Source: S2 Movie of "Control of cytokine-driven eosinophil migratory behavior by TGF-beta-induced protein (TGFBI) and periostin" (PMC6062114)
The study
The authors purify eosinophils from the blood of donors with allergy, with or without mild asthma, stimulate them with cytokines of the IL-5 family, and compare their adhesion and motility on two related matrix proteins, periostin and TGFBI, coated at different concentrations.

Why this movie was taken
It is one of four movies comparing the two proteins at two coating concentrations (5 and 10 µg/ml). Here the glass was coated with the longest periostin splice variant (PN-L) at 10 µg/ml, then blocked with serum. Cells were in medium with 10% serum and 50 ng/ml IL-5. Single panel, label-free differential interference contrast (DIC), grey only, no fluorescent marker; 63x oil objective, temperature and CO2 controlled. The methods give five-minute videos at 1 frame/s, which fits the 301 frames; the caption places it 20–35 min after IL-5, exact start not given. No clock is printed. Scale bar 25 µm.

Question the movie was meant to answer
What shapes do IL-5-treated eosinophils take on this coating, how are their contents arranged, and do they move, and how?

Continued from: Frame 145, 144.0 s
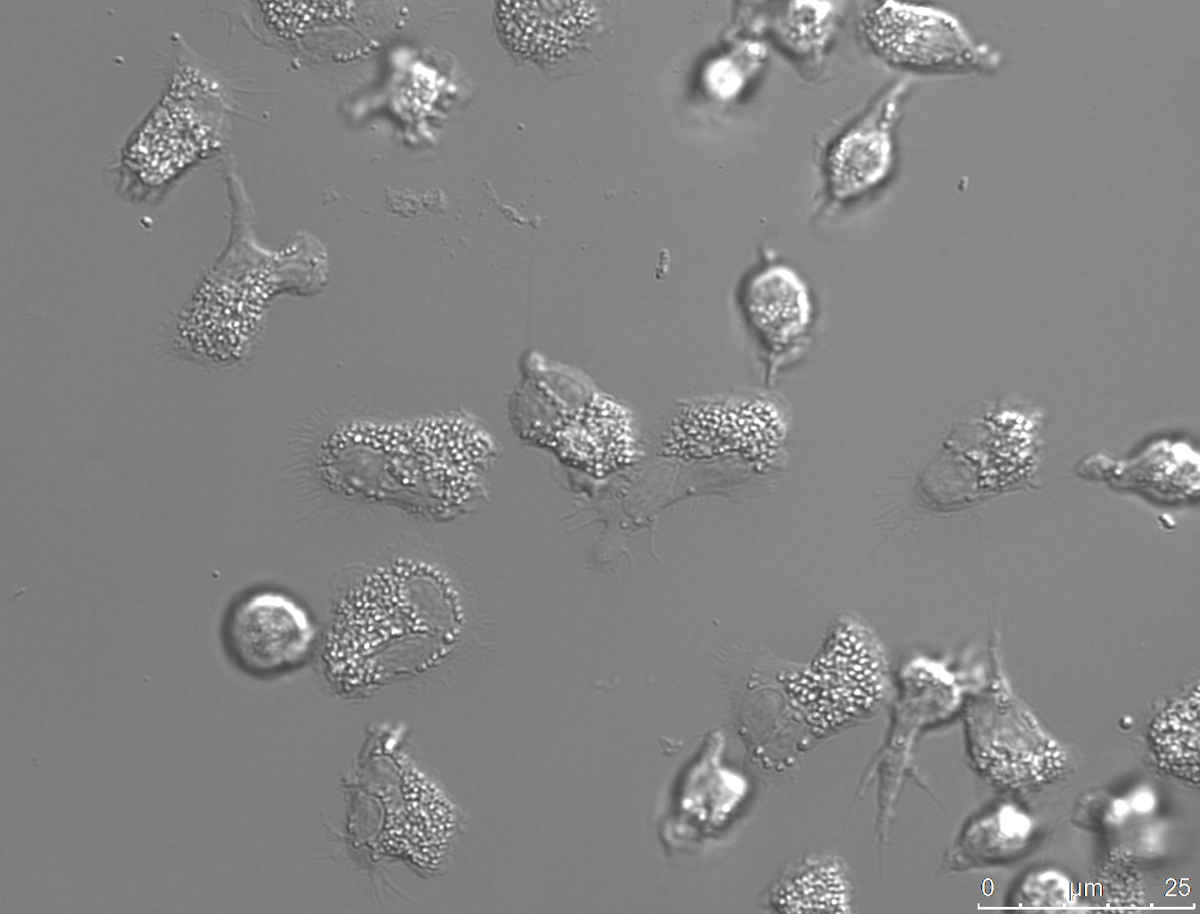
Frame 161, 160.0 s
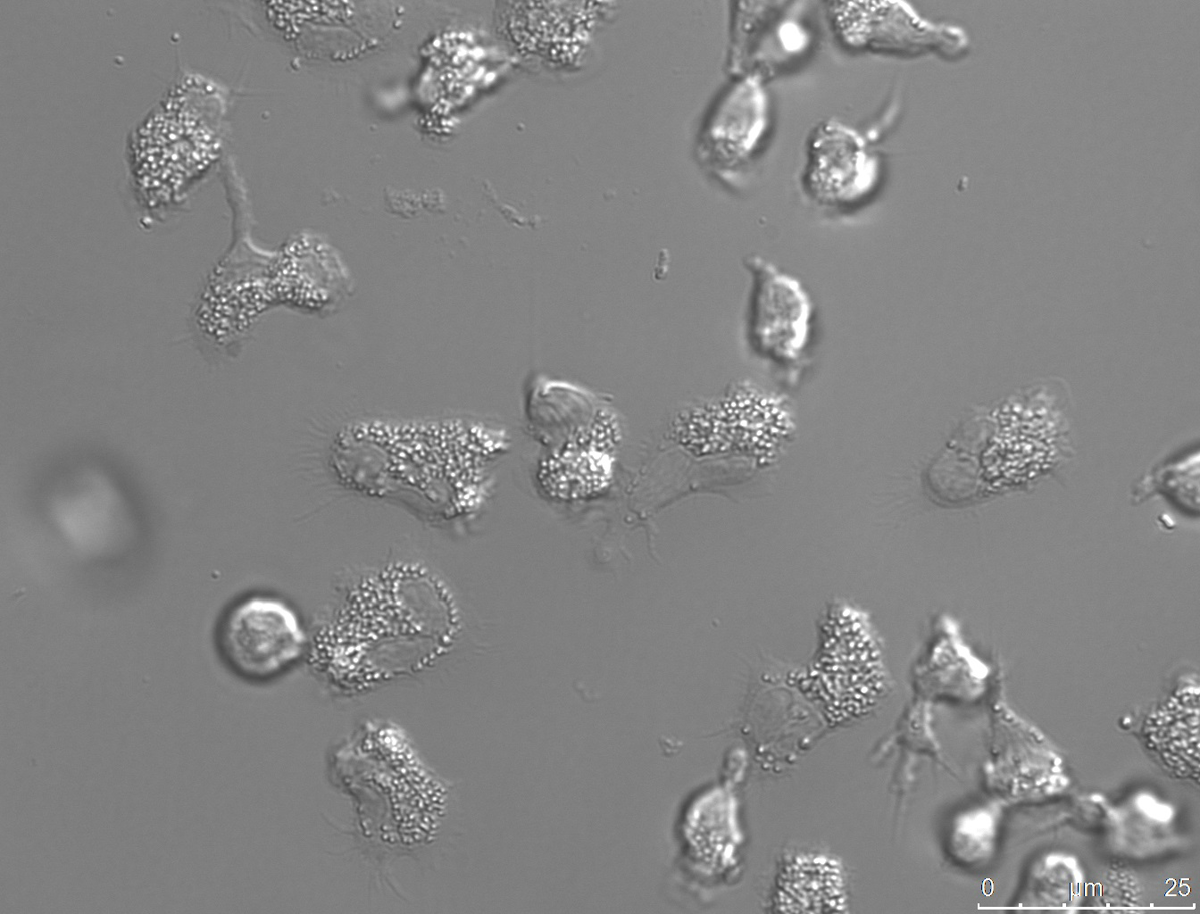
The eosinophils keep choosing new fronts, and one such choice corrects my last note. In the stretched upper-left cell, granules pour into the smooth side bulb, which advances about 3 µm while the old lobe thins and its tail stays anchored. The bulb was therefore probably a new, pressure-filled front, not a nucleopod.

The former long-tailed cell is a better nucleopod candidate. After meeting its neighbour's rear it withdraws and shortens, and a waist now separates rounded-up granules from a smooth bulb filled by a probable nucleus. Cortical myosin could be squeezing the two compartments apart.

The reversed cell spreads a thin sheet about 3 µm ahead of its granules with its rear barely moving, while the bright cell it released crawls off at roughly 20 µm/min, knob last. The tethered cell's body shifts about 3 µm against its neighbour's tail, yet its stalk still holds. At far left, an out-of-focus cell drifts in, probably not yet attached.

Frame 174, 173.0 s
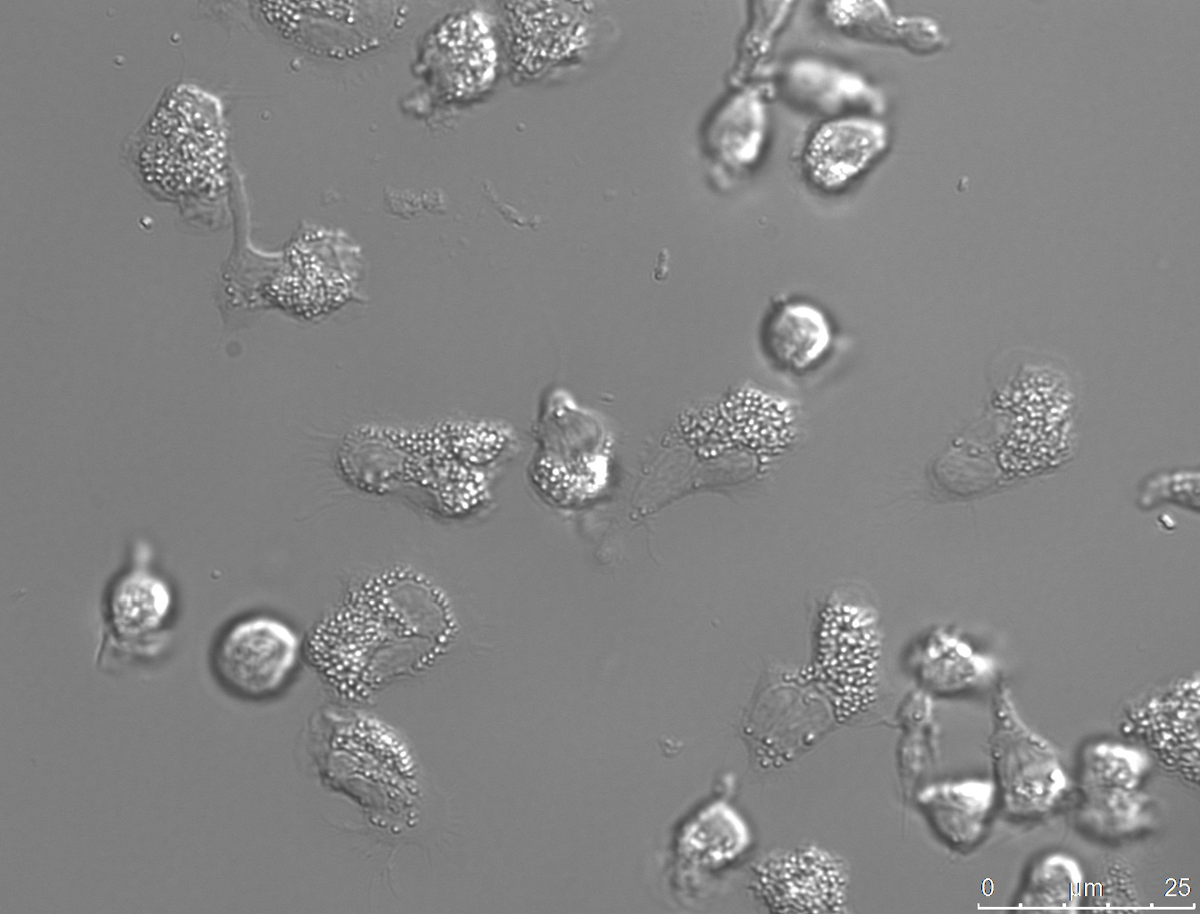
The eosinophils show that emptying or withdrawing a rear need not mean forward travel. The stretched upper-left cell drains its old lobe into the former side bulb, leaving a granule-poor sheet, yet its front gains only 1-2 µm while the tail holds. The reversed cell travels better: its clear sheet and granules advance 3-4 µm while the probable nucleus trails.

Elsewhere contraction wins. The eosinophil above the central spread cell pulls in its tail and rounds into a sphere within about 8 s, and one at upper right swallows its thin rear. Myosin tension probably exceeds grip there, with no stable front to use the slack. In the lower-right cluster, one cell shortens its link and rounds up, another fans a broad edge toward the tethered cell's stalk, which still holds.

The former long-tailed cell loses its waist, but its two compartments stay apart: granules keep to the front half, a smooth, ridged region that probably holds the nucleus keeps the rear half, and a small clear knob buds from its end. The constriction was therefore more transient than the segregation, and the knob is too small to hold the whole smooth region. The far-left arrival comes into focus already bearing a tail and ruffles, so polarity probably preceded firm attachment.

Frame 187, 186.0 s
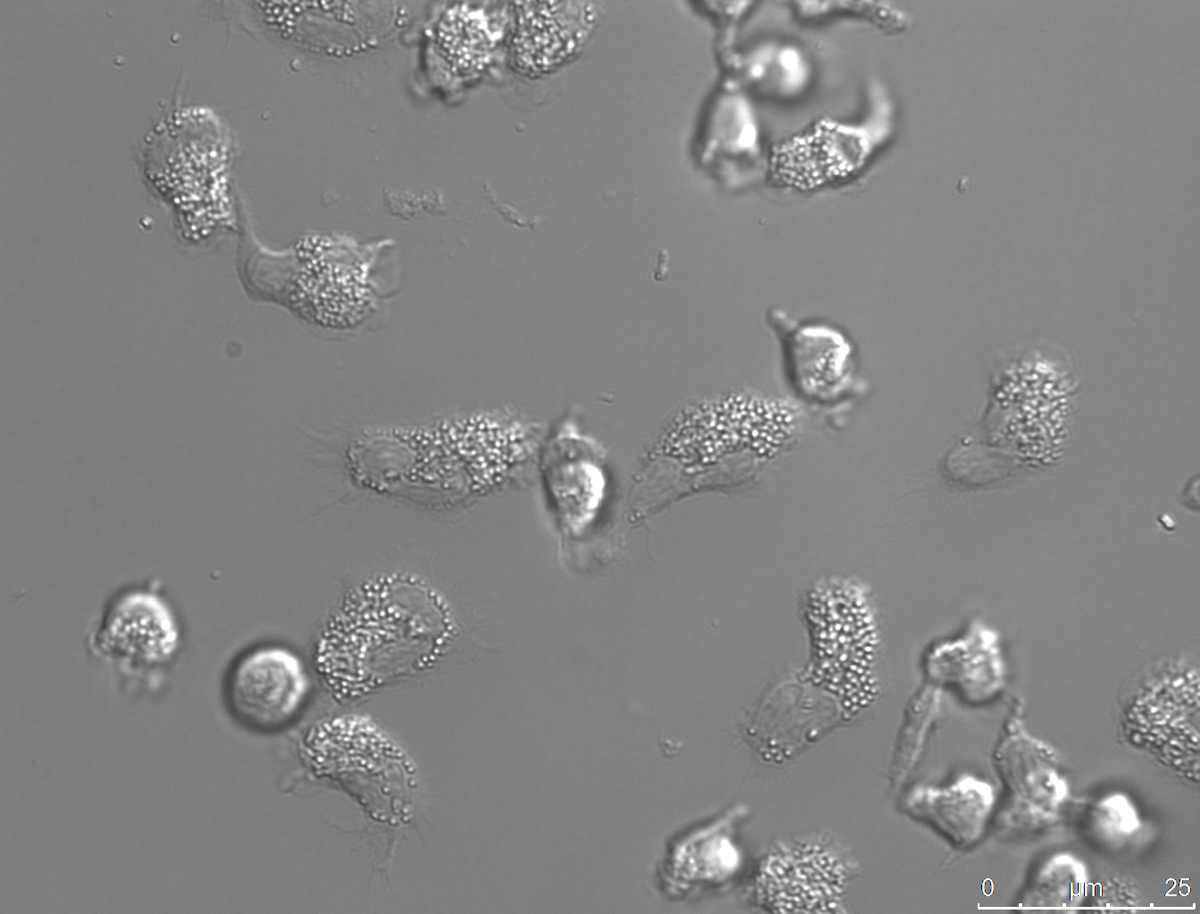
Rounding by these eosinophils proves reversible: a cell that contracts into a sphere can polarise again within seconds. The eosinophil above the central spread cell draws out a knobbed tail and ruffles on the opposite side within about 7 s, then travels roughly 4 µm before becoming compact again beside that neighbour. Cortical tension was probably broken locally, letting actin rebuild a front. At upper right, a rounded cell likewise sends granules into a front that gains about 4 µm, with a curved tail behind. The far-left arrival does the opposite, losing its tail and rounding while its ruffles persist, so its early polarity was not stable.

The stretched upper-left cell finally gains ground. A thin sheet advances about 4 µm as its lower rear corner releases, though its long tail still holds. The reversed cell's granules fill its clear sheet and its rear narrows around a smooth oval, a nucleopod candidate, with little frontal gain. The cell it released leaves the field at about 23 µm/min.

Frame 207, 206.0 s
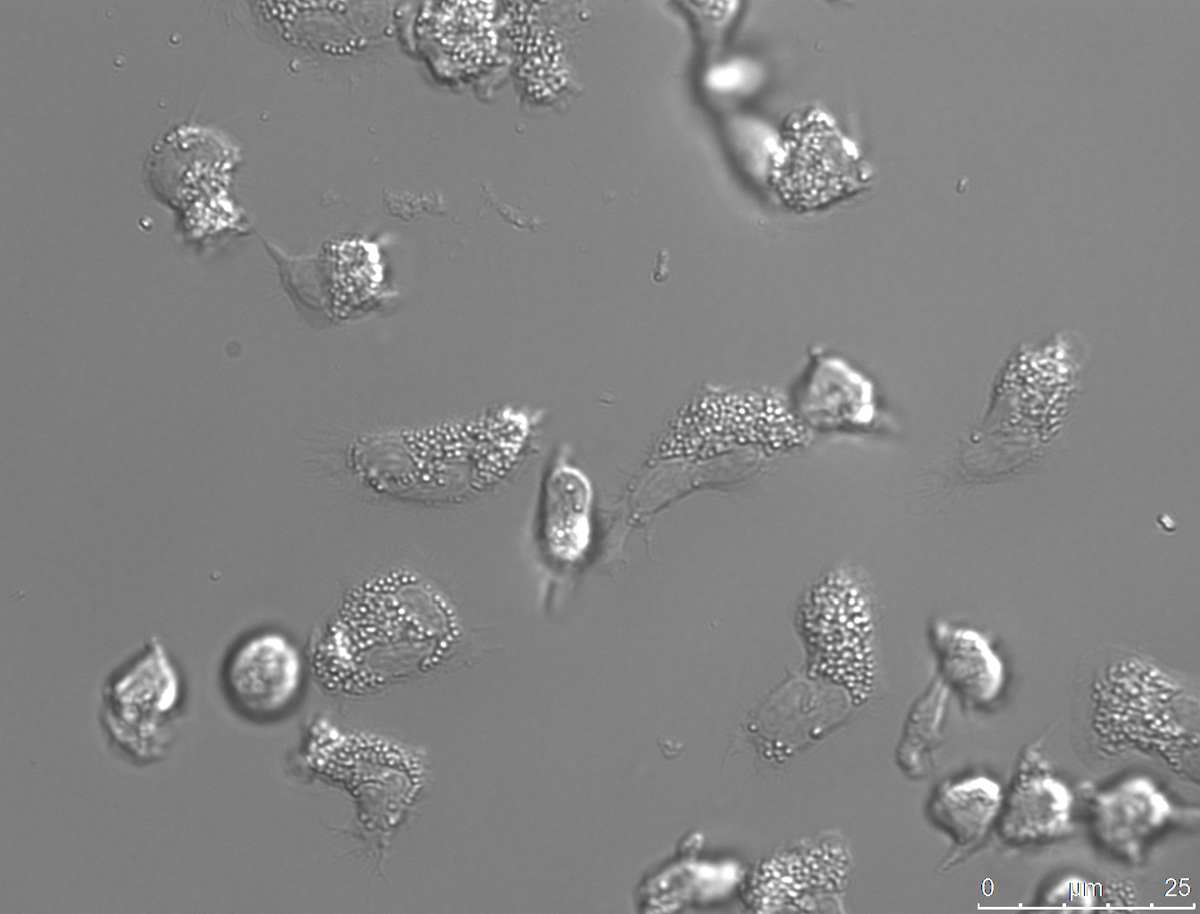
Contraction now overtakes some of the strongest anchors, while free cells keep crawling. The stretched upper-left eosinophil's long-held tail partly gives: by about 200 s its tip has moved about 5 µm toward the body and caught again, while the clear frontal sheet collapses and granules pile up. Myosin pull has probably exceeded integrin grip without a stable front to use the slack. The tethered cell's stalk also yields, drawing in about 3 µm.

The far-left arrival repolarises with more success, travelling toward its ruffles at roughly 24 µm/min with a pointed rear behind. The round cell beside it does not advance over the same seconds, so this travel is not simply shared drift. The eosinophil above the central spread cell moves about 4 µm and presses against that neighbour, yet extends its thin process on the opposite side, into free space; contact may be turning its front away.

The reversed cell draws its smooth oval forward 2-3 µm and loses the waist, weakening the nucleopod reading. A waist instead appears in the cell next to the released tail, where granules crowd away from a smooth dome that may hold the nucleus. At upper right, the rounded cell reabsorbs its curved tail, so its elongation was brief.

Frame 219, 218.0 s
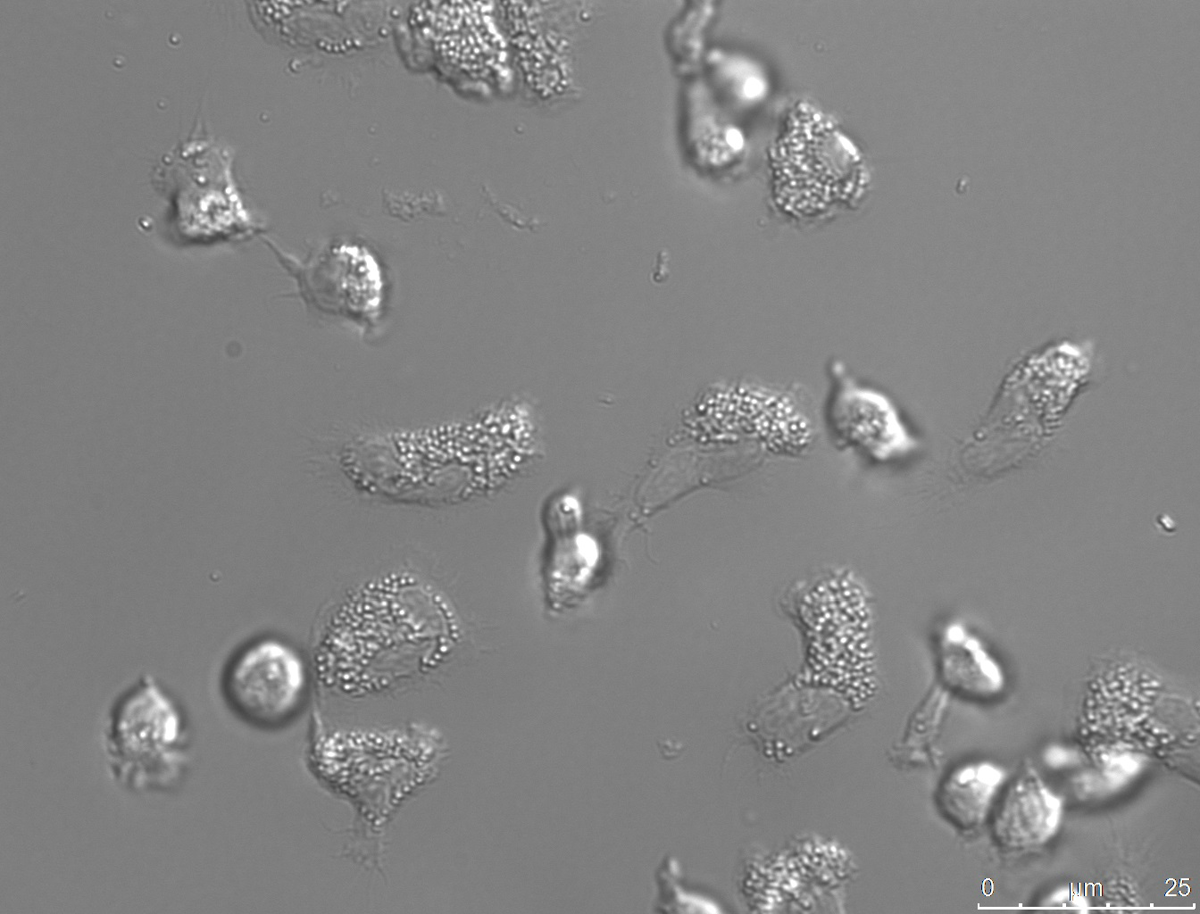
The eosinophils keep pulling free of one another, while cells with fixed tails contract in place. The compact cell that was touching the central spread one breaks contact and travels about 4-5 µm, knob last. In the lower-right cluster another slips its link and shifts 4-5 µm, and its blurred outline against the right-margin cell suggests that it rides partly over it.

The stretched upper-left cell rounds up further, but its shortened tail stays attached at the tip, so the new anchor bears the pull. Its neighbour's smooth dome collapses, leaving retraction fibres, which again suggests a transient shape rather than a stable nucleopod.

The narrow cell left of the central spread one draws its upper end down about 5 µm while its lower tip barely moves. A waist then separates a smooth knob from the main body; cortical myosin probably pinches there as cytoplasm fills the opposite process. The far-left arrival keeps its polarity, following its ruffles at roughly 17 µm/min.

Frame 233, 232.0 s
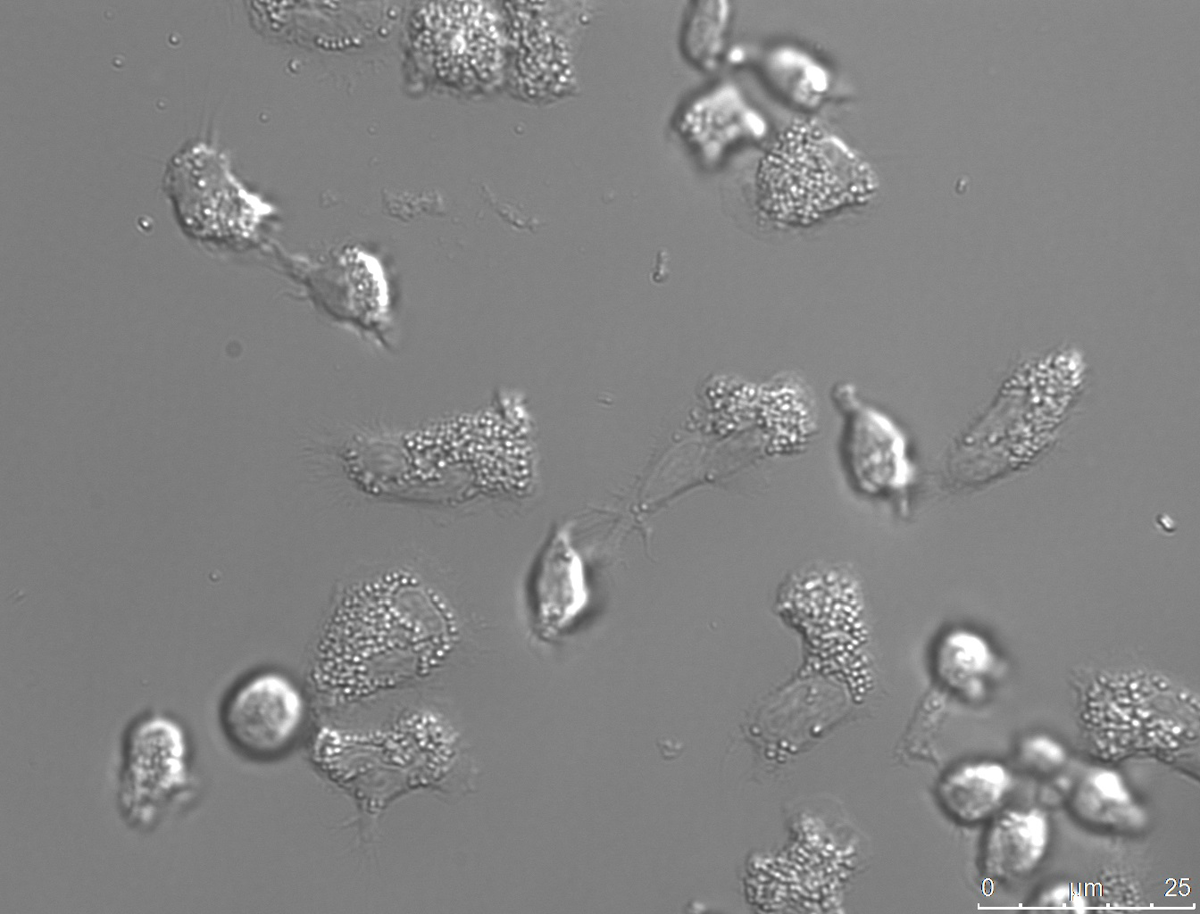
Pressure and contraction are moving cytoplasm between compartments faster than most of these eosinophils travel. The tethered cell inflates a smooth bulge within about 7 s, then draws its other lobe into it and rounds up. Cortical myosin probably drives this flow, but the periostin-anchored stalk holds. The narrow cell left of the central spread one does the reverse, absorbing its knob into a spindle that shifts about 3 µm, so that waist was transient.

In the lower-right cluster, the cell overlapping the right-margin one slides off it. A rounded knob now sits behind a thin beaded neck, a nucleopod candidate whose contents DIC cannot identify. At upper right, two cells separate, one moving about 7 µm in 14 s (roughly 30 µm/min) and trailing a narrow neck.

Flatter cells change less: the one near the lower margin extends a thin sheet about 3 µm ahead of its granules, while the elongated right-hand cell lets granules spread rearward, weakening its segregation without advancing. The round cell drifts nearly 4 µm, still unspread.

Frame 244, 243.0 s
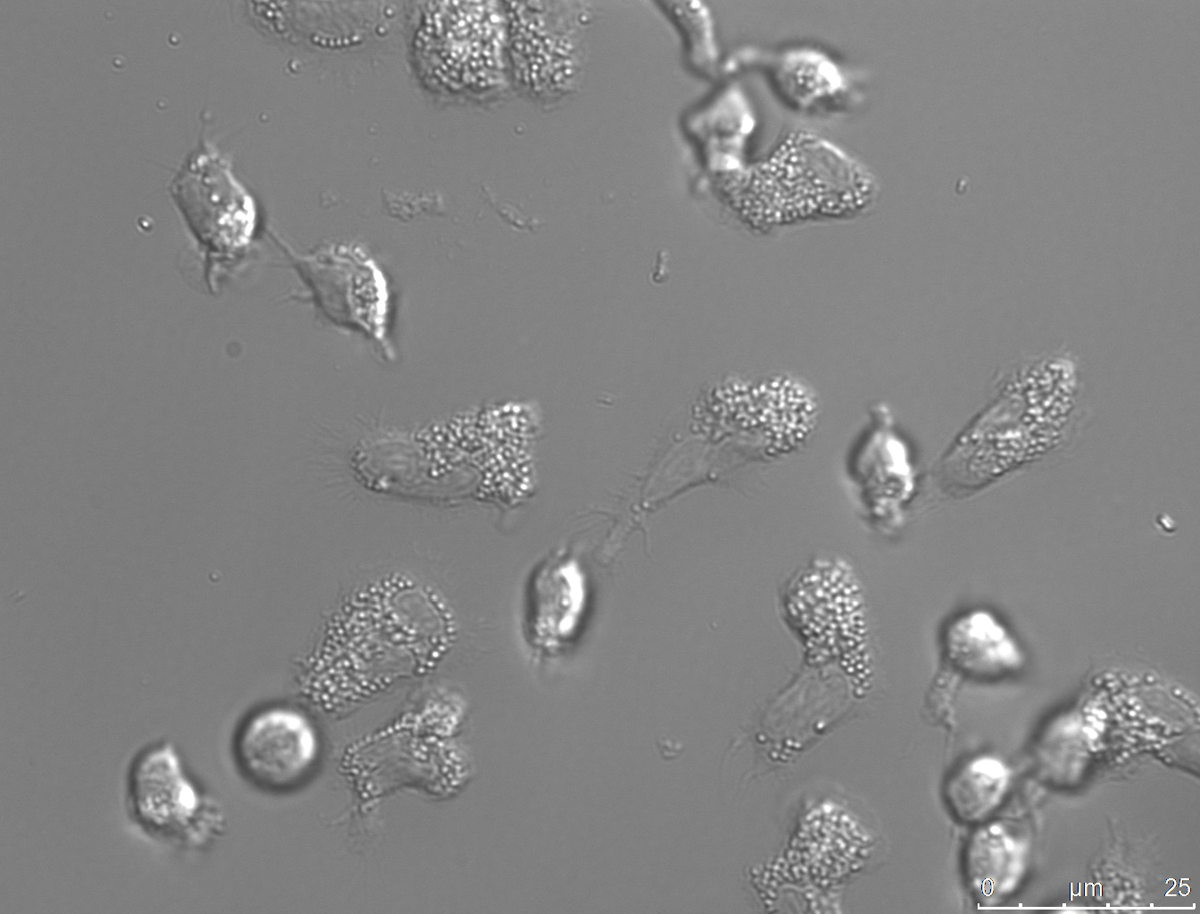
Direction is not fixed in these eosinophils: contact and cortical tension keep redirecting them. In the lower-right cluster, the cell that had slid off the right-margin one turns back and overlaps it again, its body shifting about 7 µm in 11 s. Its knob shrinks and is absorbed, so that nucleopod candidate was also transient.

Next to it, the tethered cell's long-fixed stalk narrows and its foot draws up about 3-4 µm, while the swollen body moves away and points a new lobe outward. Myosin tension is probably overcoming integrin grip there, though a thin fibre remains.

The flat cell by the drifting round one drains its left corner, which retracts about 3 µm, and packs granules into two competing lobes. At upper right, a granule-rich cell likewise extends about 4 µm toward its neighbour, leaving a smooth oval, probably nuclear, behind.

The compact knobbed cell right of the central spread one crawls steadily, its front ruffling and its knob following by 4-5 µm.

